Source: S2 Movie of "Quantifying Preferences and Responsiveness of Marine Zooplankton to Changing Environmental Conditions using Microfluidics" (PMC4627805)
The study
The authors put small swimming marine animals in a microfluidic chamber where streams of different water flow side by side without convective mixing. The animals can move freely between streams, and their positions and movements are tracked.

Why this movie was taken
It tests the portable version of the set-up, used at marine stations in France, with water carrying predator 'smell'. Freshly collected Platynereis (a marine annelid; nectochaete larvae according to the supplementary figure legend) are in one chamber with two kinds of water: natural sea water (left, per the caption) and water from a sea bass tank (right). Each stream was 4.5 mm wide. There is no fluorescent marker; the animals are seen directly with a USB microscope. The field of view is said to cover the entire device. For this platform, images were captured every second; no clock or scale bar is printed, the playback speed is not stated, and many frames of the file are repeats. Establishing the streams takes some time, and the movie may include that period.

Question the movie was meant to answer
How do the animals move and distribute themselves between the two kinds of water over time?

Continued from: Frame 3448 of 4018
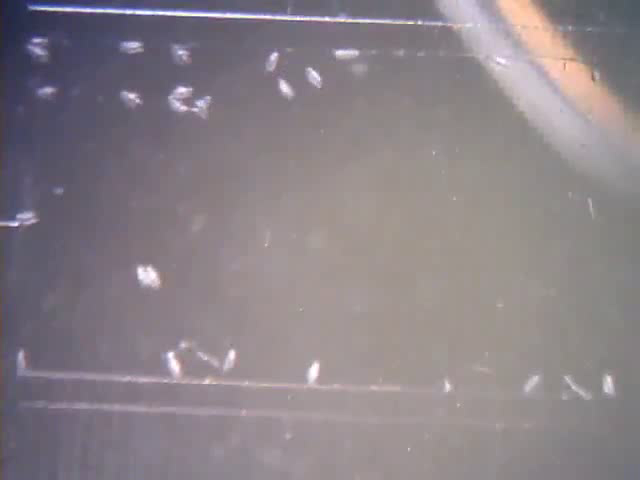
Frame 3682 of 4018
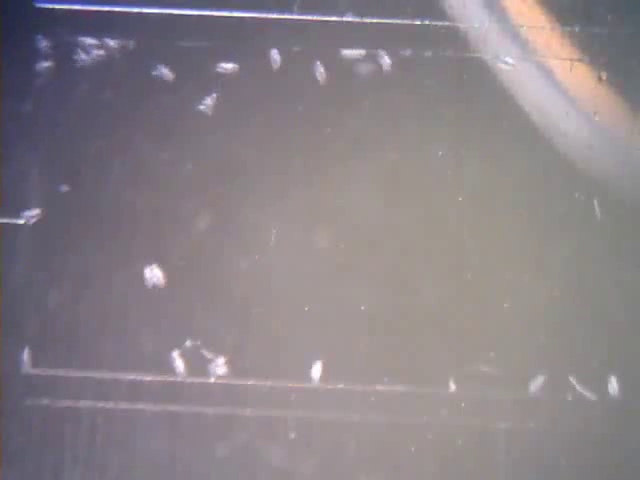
One larva now returns to nominal bass water, the first clear reversal since that half emptied. The smooth oval near the upper wall, probably the one that had just glided toward sea water, turns back, touches and slips past its neighbour at the midline, then curves up to the wall two or three body lengths into the bass side. Ciliary swimming fits this steady path. The neighbour stays put, so a shared current is unlikely, and there is no recoil at the boundary, so any avoidance is only a bias.

The loose ring breaks up early: one larva moves toward the upper wall, one turns beside its partner and later leaves toward the midline, and the wedge-shaped third stays. Contact was therefore temporary. Nearer the shaded corner, several larvae draw into a tight, ragged group along the wall, consistent with shade, wall or contact attraction. A lower-wall larva bunches from an oval into a rosette almost in place, probably bending or spreading its parapodia. Most animals remain in sea water.

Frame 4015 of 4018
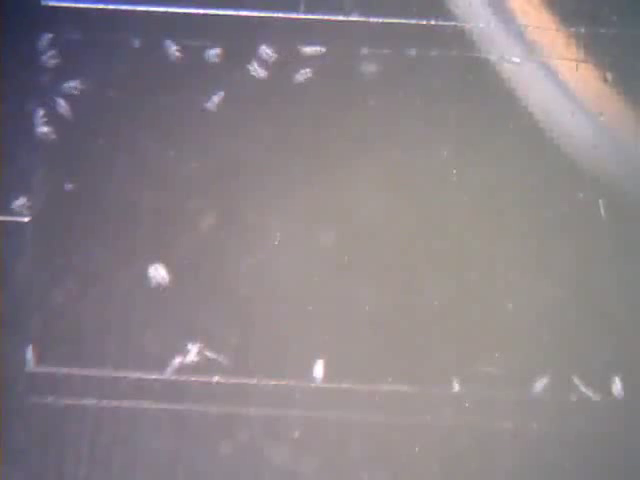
The return to bass water proves brief. The larva that had crossed swims back early and meets the one resting along the upper wall just inside the bass side; both then move to the midline and jostle with the two larvae resting there. The four finish as two loose pairs at or inside the sea-water side of the boundary. That strengthens the bias away from bass water, though contact may also have drawn them together.

The tight group in the shaded corner opens out from the start: several larvae creep down the side wall and one moves into open chamber, probably by weak ciliary swimming or parapodial crawling. Shade and wall contact therefore do not hold them. Along the lower wall, the rosette moves about one body length to its neighbour beside the strand, where they turn against each other. The mid-chamber pair stays pressed side by side in one compact, spiky outline, so contact can also last.

The recording ends with nearly all recognizable larvae in nominal sea water; the two larvae in the lower bass corner never move. Starting from a bass-side majority, this fits odour avoidance built from many individual excursions, but without swapped streams, light remains an alternative.

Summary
Nectochaetes swim with cilia, steer by trunk bending and probably also crawl on their parapodia, so their distribution emerges from individual bouts of rest and travel. At frame 1, roughly two-thirds of about twenty larvae lay on the nominal bass side. Through frame 370 they mostly turned or changed posture in place, although one wall-group larva crossed the midline along the upper wall near frame 298. By frame 712 larvae were travelling farther, and between 712 and 982 a second one crossed the open chamber to sea water. The halves were nearly balanced by frame 1423, sea water held the majority by 1837, and the bass side was largely empty by 2683. Against this trend, two larvae swam down the bass-side edge into its lower corner, one before 982 and one between 1423 and 1837, and stayed to the end. Around 3682 one larva re-entered bass water, then returned by 4015, when nearly all the others lay in nominal sea water.

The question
The movie answers this partly. Larvae redistributed from a bass-side majority (frames 1, 298, 712) to a strong sea-water majority (2683, 4015), through separate, unsynchronized trips rather than a mass flight. They showed no consistent recoil at the midline; some paused there or crossed back, and two settled deep in bass water, so the pattern is a bias rather than a barrier. It fits avoidance of bass odour. However, the boundary is invisible, the time when the streams became established is unknown, and the sea-water side is dimmer throughout. Light, walls or contact could contribute. Larvae beside travelling ones often stayed put, so a shared drift is less likely. Swapped streams and a sea-water-only control would be needed.

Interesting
1. Spiky and smooth postures. Larvae at rest were mostly elongated, slow travellers were usually rounder or more spread, and the fastest were elongated again in about half of measurements. Rosettes sometimes smoothed and then glided (712–982, 1423–1837), but others folded without travelling (by 2683 and 3448). In the study's sharper pH movie, a swimming larva sweeps its parapodia back while a lingering one splays them, and other work describes flattening to streamline, spreading to brake, and stepping to crawl (PMC3027123). Spiky slow travel may therefore be crawling or braked swimming. Vibration-triggered startle also raises the parapodia and stops the cilia (PMC6294549), but that response should be brief. Moderate confidence, because rolling could look similar. High-speed imaging of cilia and parapodia would test it.

2. Groups of varying lifetime. Travelling larvae often stopped beside resting neighbours. Some then separated (the loose ring, 3448–3682), but one pair in mid-chamber stayed in contact from about 1716 to the end. Touch or a chemical from other larvae might prolong rest, but walls and chance could suffice. Low confidence. Compare pause times near larvae, inert beads and empty wall, in uniform water.

3. Persistent resting in both waters. One mid-chamber larva in sea water kept its place from frame 1 to the end, another probably stayed in the lower sea-water corner from about frame 57, and two stayed in the bass corner after swimming there. Individuals may differ in settlement readiness or odour sensitivity, or may be stuck or unhealthy. Low to moderate confidence. Track known individuals across repeated, reversed odour trials, then check their health and stage.

